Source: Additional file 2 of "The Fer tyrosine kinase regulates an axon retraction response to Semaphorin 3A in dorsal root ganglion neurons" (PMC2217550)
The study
The authors ask whether two related tyrosine kinases, Fps and Fer, take part in the response of mouse dorsal root ganglion (DRG) neurons to the secreted guidance protein Semaphorin 3A (Sema3A). They use biochemical assays and time-lapse filming of cultured neurons from mutant mice.

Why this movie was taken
It shows ferDR/DR axons, from embryos with a mutation that inactivates Fer kinase and destabilises the protein; a separate movie shows wild type. E14 ganglia were grown 18-24 h on Matrigel with 50 ng/mL NGF to induce axon outgrowth. Sema3A (0.53 µg/mL) was then added with NGF still present. Single panel, grey, no fluorescent marker: Hoffman modulation contrast, 20x objective, 37°C. Images were taken every 90 s for 2.5-3 h; the file has 59 frames, so the interval between its frames and the exact period covered are unsure, as is whether the first frame is the moment of Sema3A addition. No clock or scale bar is visible in the first and last frames.

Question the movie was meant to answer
How do the ends of Fer-mutant axons behave over time after Sema3A is added?

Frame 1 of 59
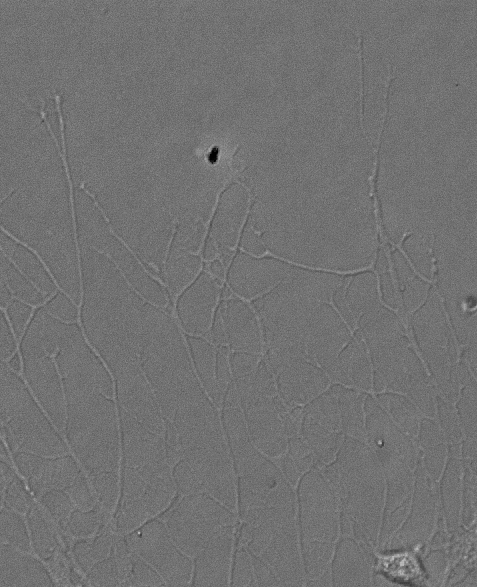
Sensory neurons of a Fer-mutant dorsal root ganglion have sent out a branching network of axons, whose cell bodies probably lie beyond the lower edge of the field. NGF drives this outgrowth through its receptor TrkA. At each tip, a growth cone pushes out actin-rich filopodia and lamellipodia while microtubules advance behind to consolidate the shaft.

In other work, Sema3A binds neuropilin-1, which signals through plexin-A. The growth cone then loses its actin-based protrusions and adhesion, stalls and collapses, and the axon may retract. Fps/Fes has been linked to this pathway through phosphorylation of plexin-A1 and CRMP proteins. Here the question is whether tips lacking Fer activity still respond, with NGF opposing the repellent.

For now the arbor is extended and largely intact: long shafts reach toward open Matrigel, side branches link neighbouring axons, and thicker stretches suggest bundling. Several leading axons end in small swellings, and a few tips carry fine processes, so the mutation has not prevented outgrowth or branching. The granular, spread cell near the lower edge is probably non-neuronal, perhaps a glial cell or fibroblast. One still frame cannot show whether tips are advancing, or whether the compact ones are already responding to Sema3A.

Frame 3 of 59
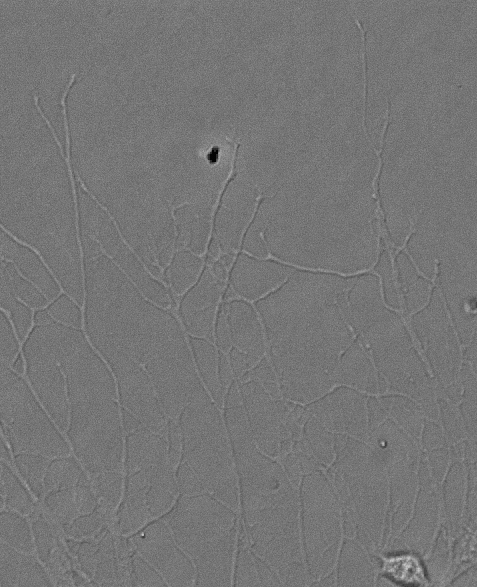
Most leading Fer-mutant axons are still growing, so there is no general collapse yet. The paired axons at the left front and the foremost axon on the right move farther into open Matrigel, by more than the slight drift of the culture. Near the centre, two axons that ended in fine processes, joined by a thin arch, become separate, thicker shafts. There, microtubules have probably filled in behind the actin-rich tips and consolidated them, with NGF/TrkA signalling supporting growth.

Loss is local. The neighbour of the foremost right axon shortens steadily over both steps. In the denser lower network, a side branch disappears and a small forked axon becomes thin and beaded, suggesting a weakening cytoskeleton or adhesion. These could be the first Sema3A responses, but ordinary pruning and exploration look the same. Because the moment of Sema3A addition is unknown, continued advance cannot yet be read as resistance: the repellent may have only just arrived.

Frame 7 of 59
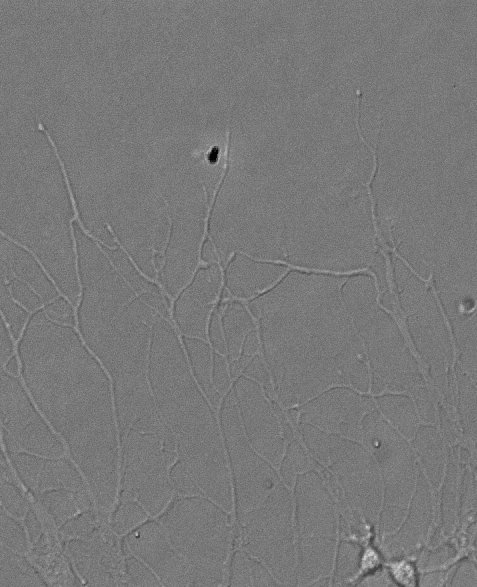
Several leading Fer-mutant axons now switch from growth to retraction, suggesting that Sema3A can still act without Fer. The foremost right axon withdraws abruptly, then nearly holds position with a compact, bulb-like tip and a bent shaft. At the left front, one of the paired axons becomes beaded and withdraws while the other pulls back more slowly, leaving a single thick axon, although the two may partly have zippered together. A second central axon lengthens for one step, then shortens until it reaches the cross-bridge. Lost tip adhesion and RhoA/ROCK-driven actomyosin pulling probably overcome NGF-supported extension; in DRG neurons Sema3A-induced collapse is known to work through ROCK (PMC4549648).

The response is uneven: the central leader advances before shrinking back, the branch of the neighbouring arch grows out to join the cross-bridge, and fine axons still appear in the lower network. With addition time unknown and no wild type alongside, normal sensitivity cannot be judged.

The granular cell becomes two smaller, blebbing cells within one step, then both put out processes. This is probably cytokinesis, which supports a non-neuronal identity, though two overlapping cells could have separated.

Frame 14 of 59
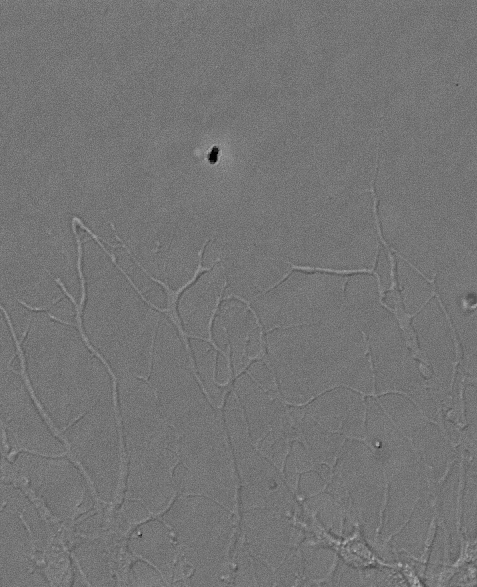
Retraction now dominates the Fer-mutant arbor, so loss of Fer does not make these axons indifferent, if Sema3A is the cause. The left leader withdraws slowly, then quickly, until its fork, where a taut side branch probably anchors it and leaves a bent peak. The central leader nearly holds, then rapidly loses its distal shaft, which thickens and coils as it shortens, appears to break near its base, and leaves a stubby branched end. The cross-bridge also withdraws from its central end. Straight, thickened remnants suggest that actomyosin tension is pulling in membrane and cytoskeleton as adhesions fail.

The foremost right axon is pulled back completely to the fork it shared with its neighbour, so that neighbour becomes the foremost tip. This surviving arm fluctuates and then shortens, yet bears a fine process at its end, either new protrusion or a retraction fibre, so growth is not abolished. A thin side branch appears near the centre and another regrows in the lower network, consistent with continued NGF support.

The two granular cells flatten and elongate, as daughters do after mitosis, so the retraction is not general cell collapse.

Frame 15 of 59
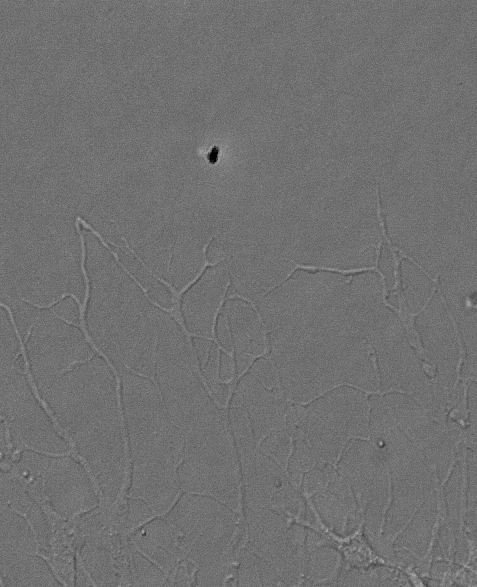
The Fer-mutant axons keep retracting at some tips while their shafts still make new branches, so tip behaviour and side-branch growth are partly uncoupled. The foremost right axon shortens markedly and loses the fine process at its tip. That process was therefore a retraction fibre or a protrusion that failed to hold, not the start of regrowth. A side branch of the central leader also withdraws, and a thin branch near the centre seen earlier is mostly lost. The leader's stubby end and the left axon's anchored peak nearly hold.

Below that peak, a thin branch appears from the left shaft, while a short branch on its neighbour disappears. The shaft's upper side branch bends over and now seems continuous with the lower one's outer stretch, suggesting contact or adhesion under tension. New branches probably reflect local actin and microtubule entry supported by NGF, though the new one could have swung into focus. This turnover shows that the shafts remain viable, but cannot measure Sema3A sensitivity.

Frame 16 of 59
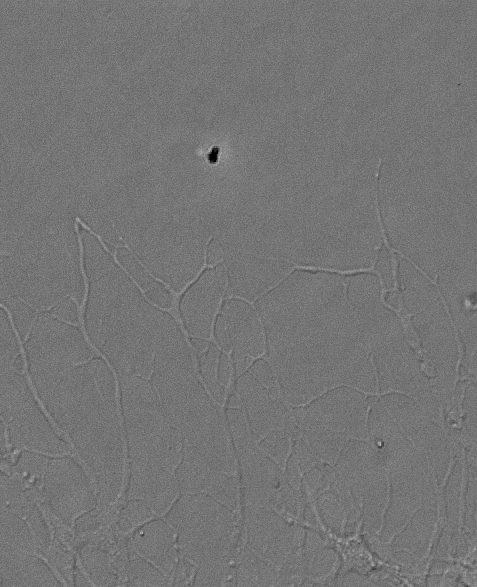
Retraction in this Fer-mutant arbor is reversible. The foremost right axon, which had just shortened, extends again within one step: its branch point stays put while the distal shaft lengthens by almost half, ending in a small swelling and a fine process. Actin-driven protrusion has probably regained adhesion at this tip, with NGF/TrkA support, though one step cannot show that the growth will last. The last note's loss of its tip process was therefore not a lasting collapse.

Side branches also probe outward. The cross-bridge's thin branch reaches the central axon's arch, a fine process extends from its free end, and a short branch lengthens below it. At the left, the neighbouring axon's branch grows up to the left shaft's side branch, probably making contact.

Loss continues elsewhere: that same side branch thins, and connecting strands in the lower network fade, by thinning or defocus. Recovery could reflect weak Sema3A signalling without Fer, desensitisation, or ordinary tip fluctuation; the wild type is needed to choose.

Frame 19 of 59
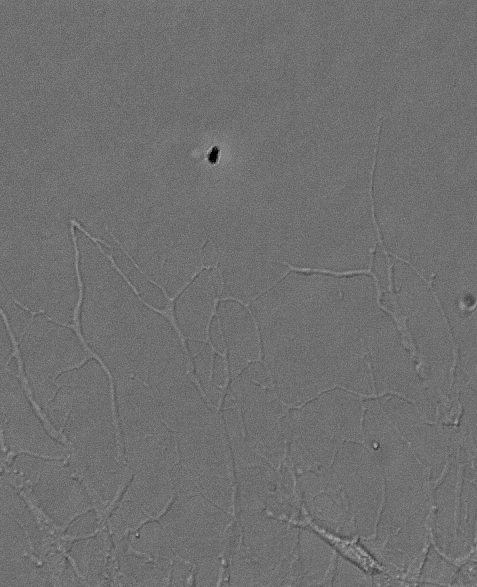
The foremost right axon keeps regrowing. Its distal shaft lengthens by nearly half again over two steps, then roughly holds, with a slender tip and no obvious swelling. Recovery beyond a single step strengthens the case for renewed actin-driven protrusion and adhesion, probably with microtubules filling in behind and NGF/TrkA supporting growth. At the left, the shaft's lower side branch also lengthens, curves and forks near its end.

Regrowth is not general. The left axon's peak holds its place, the central leader's stubby end thins, and the cross-bridge loses most of its short branch and the fine process from its free end, so these were transient probes. Neighbouring tips in the same bath behave oppositely, which points to local control of cytoskeleton and adhesion.

Two left shafts now appear cut off from the lower network. A focus shift probably explains much of this, since their outer parts do not recoil, though breakage remains possible. The non-neuronal cell becomes more spindle-shaped. Fer-mutant tips can clearly resume growth, but not necessarily because Sema3A signalling is weaker.

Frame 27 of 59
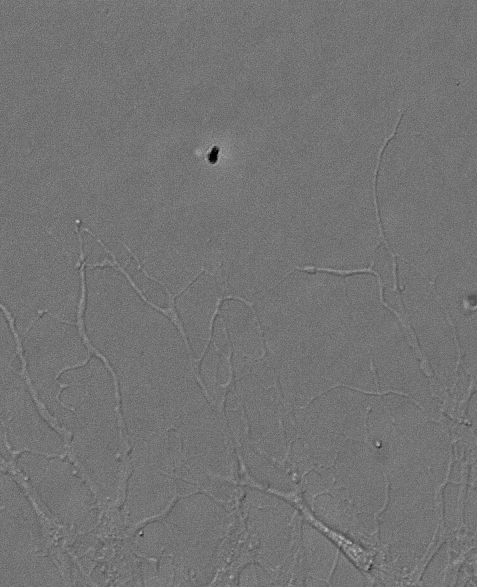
The foremost Fer-mutant axon on the right alternates between growth and withdrawal. Its tip first probes farther out, then shortens and becomes blunt, and in the last steps regrows, ending slightly beyond its starting reach with a thicker shaft. Its regrowth is therefore unstable, probably because NGF-supported protrusion and contractile withdrawal are closely balanced there.

Elsewhere the balance favours loss. The cross-bridge slowly shortens and its end swells. The left axon holds its peak, but late on its distal shaft thins and beads to a small knob while a strand links the shaft lower down to the tethered side branch, perhaps by adhesion or zippering under tension. Its lower branch curls into hooks.

The left shafts again run into the lower network, so their apparent cut was a focus effect.

The non-neuronal cell broadens, puts out and loses a second process, then elongates toward the central axon, probably touching it. Its continued motility argues against general damage to the culture.

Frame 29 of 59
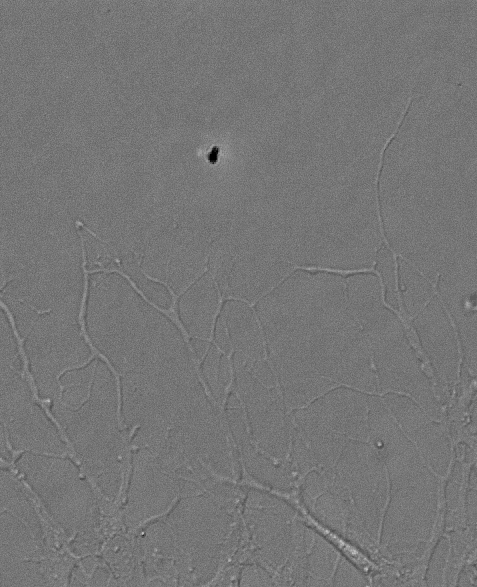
Protrusion gains ground over these two steps, mostly as fine branches rather than advancing leaders, so the Fer-mutant axons are still assembling actin after their earlier retraction. The cross-bridge stops shortening and its swollen end slims. The thin strand that tethers this end to the central arch was faint but never lost; it now stands out clearly along its whole length, perhaps because it thickens or is pulled taut, though sharper focus would look the same. In the lower right network, an arched side branch sends out a process that lengthens at each step, while a fine strand appears to join it to a neighbouring shaft, though sharper focus may help reveal it. The foremost right axon holds, then extends modestly.

At the left, the lower link to the tethered side branch thickens as the strand from the peak thins, so adhesion or zippering probably shifts tension to a lower fork. The lower branch's hooks now form a loop with the shaft.

The non-neuronal cell narrows further and its leading process splays. NGF support or fading Sema3A signalling could explain this regrowth; without wild type, reduced sensitivity remains unproven.

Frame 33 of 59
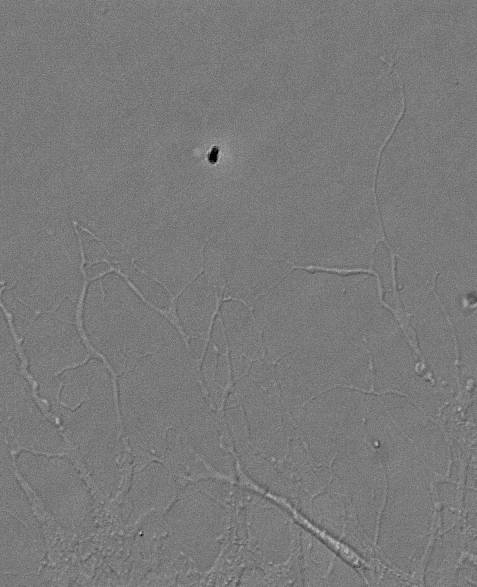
The foremost right Fer-mutant axon now grows steadily, so net extension replaces its earlier alternation. It lengthens at every step, though in shrinking increments, adding roughly a quarter to the shaft beyond its branch point. Its slender tip turns and then splays into fine processes, consistent with a growth cone regaining actin-rich protrusions and adhesion, with NGF/TrkA support.

Other tips do not follow. The left peak and cross-bridge hold; the cross-bridge stays tethered to the arch by its thin strand, which fades toward the arch. The left shaft's hooked loop opens, while a thin branch grows from its other side and its lower fork shifts farther down, probably by zippering.

The far-left axon and the base of the growing right axon become beaded and swollen, perhaps from local cytoskeletal strain, although defocus adds to their apparent gaps. The non-neuronal cell loses a side process and extends its branched leading end. Sustained recovery fits weakened or fading Sema3A signalling, but does not distinguish them.

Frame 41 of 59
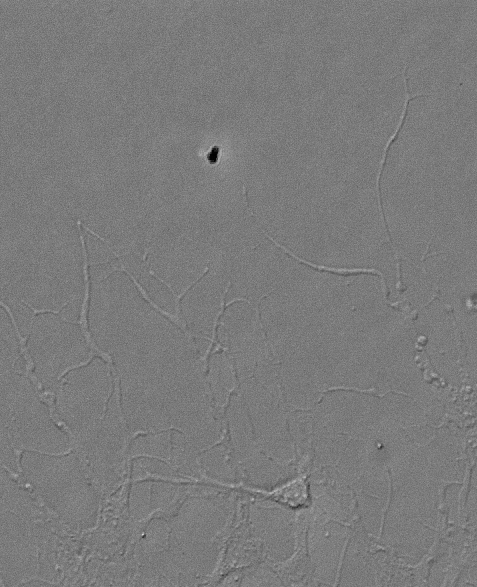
The Fer-mutant arbor is being remodelled, with new growth beside local shaft failure. The cross-bridge, stalled until now, extends steadily. A fine process first grows outward from its end while the strand to the central arch is still attached; then the strand goes and the new process thickens into the lengthening shaft. Actin protrusion followed by microtubule entry probably builds this extension, which therefore did not wait for release of the tether. The foremost right axon's steady growth stops; it loses its hooked tip, fluctuates, and ends in a small fork slightly short of its earlier reach.

The swollen shaft below both breaks into a chain of beads, most clearly late on, suggesting local cytoskeletal collapse or degeneration rather than mere strain and defocus. The distal parts stay extended and motile, as severed axons can for hours, though thin continuity may remain.

The left shaft straightens to its peak as its lower link weakens, so the presumed zippering partly reversed. The arched side branch loses its upright process.

The non-neuronal cell extends its leading process, then rapidly pulls in its rear and rounds up its body, as migrating cells do. Local regrowth still cannot establish reduced Sema3A sensitivity.

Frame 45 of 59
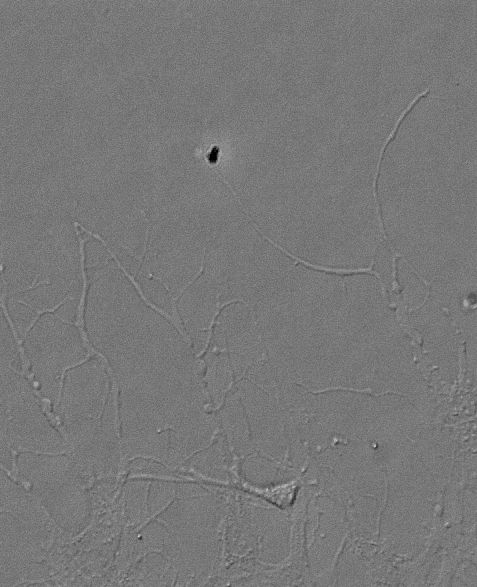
Growth and shaft failure still coexist in the Fer-mutant arbor. The cross-bridge's fine tip advances farther into open Matrigel early on, then nearly holds, and its distal part straightens into one slender process. Protrusion is probably being consolidated under tension, with NGF support. The foremost right axon folds its end fork into a single, thicker, blunt shaft with little net shortening, suggesting lost protrusion rather than full collapse.

The beaded shaft below them briefly looks more continuous, then fragments again with smaller beads. Focus contributes, so my suggestion of severance is less secure. The central leader's shaft also swells and beads, and its lower end curves to meet a neighbour that is putting out fine branches. A thin branch also rises from the left tethered side branch.

The non-neuronal cell regrows a rear process, which shrinks back beside a beaded strand, perhaps a retraction fibre or a pulled axon. A side protrusion grows from its leading process, so its rounding was transient. Sema3A sensitivity remains unresolved.

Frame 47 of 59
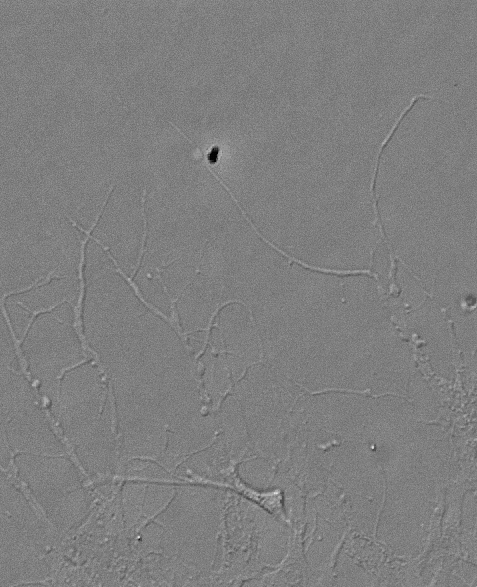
The Fer-mutant arbor is extending again, now including the left axon that had held its bent peak for much of the movie. Fine processes first probe from the peak; by the next step the two arms extend past each other and form a cross. The peak may therefore have been two adhering tips rather than one tethered bend, although new sprouts from a fork would look similar. A branch on the right-hand arm also lengthens and thickens, probably as microtubules enter an actin-led protrusion.

The cross-bridge pushes a fine tip well ahead in the second step, and the central arched branch curls down toward its neighbour. The foremost right axon only bends at its tip, while the shaft below stays beaded.

The non-neuronal cell's rear process briefly reaches the beaded strand, then disappears, leaving a free fragment. This favours a retraction fibre over a pulled axon. Late regrowth fits weak or fading Sema3A signalling, but distinguishes neither.

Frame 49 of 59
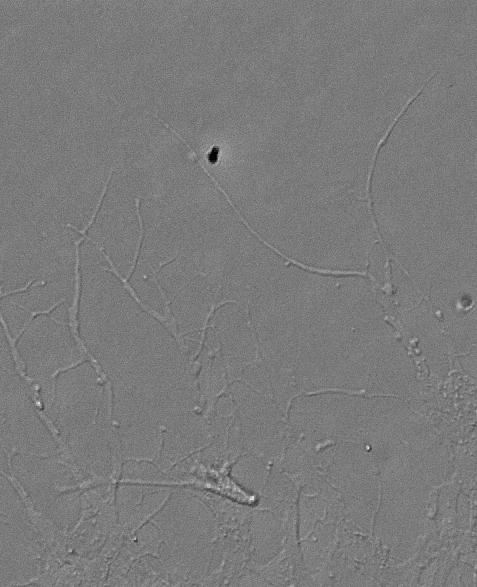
The Fer-mutant tips that had stalled or probed earlier now turn those probes into net extension. The foremost right axon straightens its bent tip and grows into open Matrigel as a tapered process, recovering from its blunted state. The cross-bridge's fine tip keeps advancing while the shaft behind it thickens, and one arm of the left cross lengthens. Actin-led protrusion is probably regaining adhesion, with microtubules following and NGF/TrkA supporting growth. The response stays uneven: the right-hand arm's branch loses its fine end to a small knob and nearly stops.

The foremost axon grows although its base is still broken into beads, so some continuity may remain, or a severed segment may still be motile.

The non-neuronal cell releases its fan-shaped rear, which rounds into a bulb, then pulls forward as the body broadens and ruffles. Rear detachment and actomyosin contraction probably drive this migration step. Late axon growth shows recovered motility, but cannot separate a weaker Sema3A response from a fading one.

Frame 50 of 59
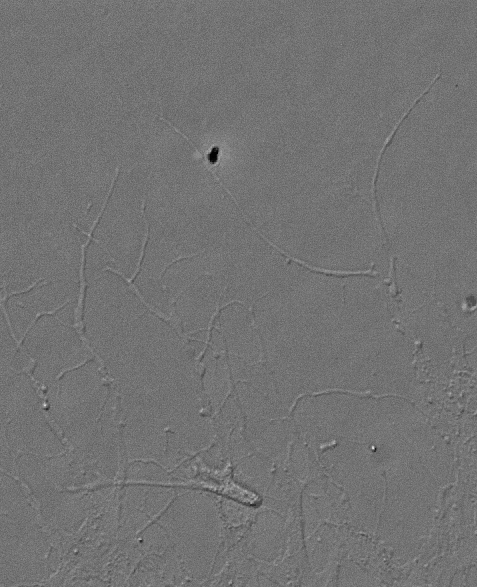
The Fer-mutant leaders pause after their recent growth. Once the whole field's small sideways drift is allowed for, the foremost right axon keeps its reach, though its tapered tip is blunter. The cross-bridge also stays extended, with a slight loss at its fine tip. Protrusion and withdrawal are probably close to balanced at these ends.

Smaller branches are still remodelled. The left shaft's own arm beyond the crossing holds its length, and a short process appears beside it just above the crossing, probably a new actin-led sprout. The other arm thins between the crossing and its own branch point, where a short side spur thickens, so its outer segment may be withdrawing. The arched axon in the lower network now shows a thin process at its near bend.

The beaded shaft beneath the foremost axon and cross-bridge is sparser, with clearer gaps. A focus change probably contributes, but failing continuity remains likely. Both distal segments persist without recoil, so adhesion still holds them.

The non-neuronal cell's rear bulb flattens into a broad, blunt end, while its leading process stays in place.

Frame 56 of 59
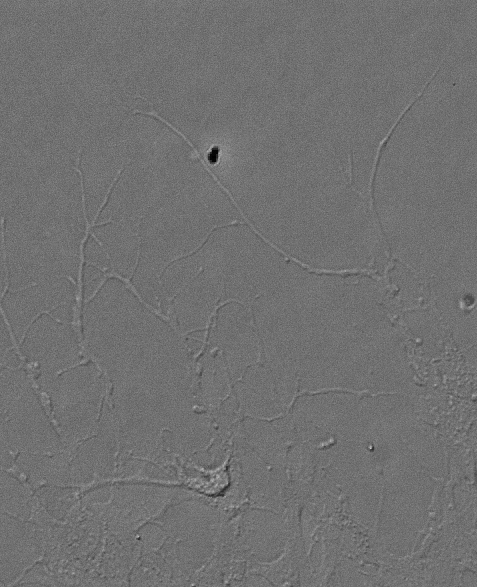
Renewed growth is now widespread in the Fer-mutant arbor, so earlier withdrawal has not left these axons unable to extend. The cross-bridge splays its tip into a small fork, advances and then turns, while its shaft thickens almost to the end. Microtubules and membrane are probably consolidating the path laid down by actin-led protrusion, with NGF/TrkA support. A thin central branch lengthens until its swollen end meets the cross-bridge. From the left crossing, a fine new arm reaches most of its length within the first two steps, then fluctuates and thickens, while the side branch on the other arm withdraws to a knob before a thin process regrows from it. The farthest-left axon also sends a process outward, as its older side branch shortens.

The foremost right axon nearly holds its reach with a finer tip, but makes a side branch. Its base remains beaded, briefly looking more continuous through focus.

The non-neuronal cell draws its rear toward its leading process, becoming compact, probably by actomyosin contraction.

Sema3A evidently does not maintain lasting arrest here; weak signalling, desensitisation or ligand loss could each explain that.

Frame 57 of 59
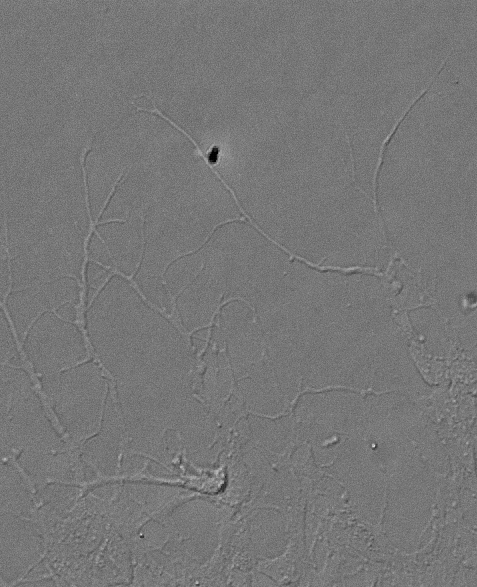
The Fer-mutant axons keep extending modestly. Beyond the slight drift of the culture, the foremost right axon gains a little reach with a fine tip, and its new side branch lengthens clearly in this single step. The newest arm of the left cross hardly advances but becomes thicker and blunter, while the short spur at the crossing lengthens. Microtubules and membrane are probably filling in behind actin-led protrusions, with NGF/TrkA support. The cross-bridge holds its forked tip, and its shaft kinks where the central branch met it, suggesting adhesion that now bears tension.

The far-left shaft, recently broken into beads, looks thick and continuous again, so much of that beading was probably defocus rather than degeneration. The foremost axon's base remains broken up beside a smooth-edged granular area, perhaps a flat, spread cell.

The non-neuronal cell withdraws its rear horn and slims toward its leading process while its upper edge ruffles, continuing its contraction. Renewed growth still cannot separate weak from fading Sema3A signalling.

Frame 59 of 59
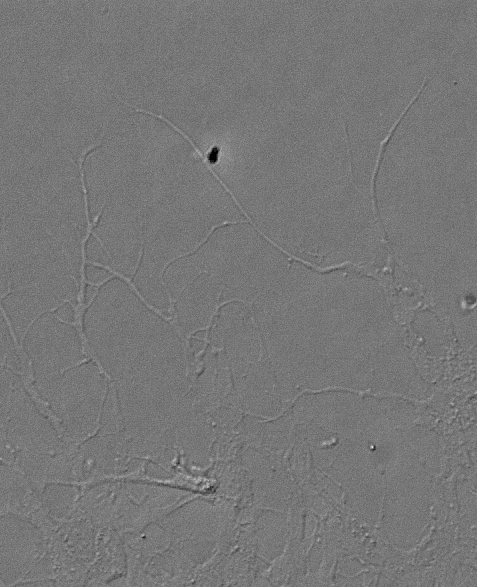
The Fer-mutant axons end the movie still dynamic, with withdrawal again at some tips. The foremost right axon first gains slightly, then loses its fine end and a clear part of its reach in the final step, leaving a thicker, shorter shaft. At the left crossing, the left shaft's older, right-leaning arm withdraws over both steps to a short bulb and its spur disappears. The newest arm holds but hooks its tip further, and the cross-bridge's fork resolves into one fine process. Local adhesion loss and actomyosin pull have probably overtaken NGF-supported protrusion at the shrinking tips.

In the lower network, the fine end of the arched axon is again visible running to the granular area; it had been seen there before, so sharper focus explains this better than sudden growth. The non-neuronal cell narrows its rear further.

Over the whole movie, axons withdrew, often regrew, then partly withdrew again. Without wild type and the addition time, this shows unstable rather than lasting retraction, not a measured loss of Sema3A sensitivity.

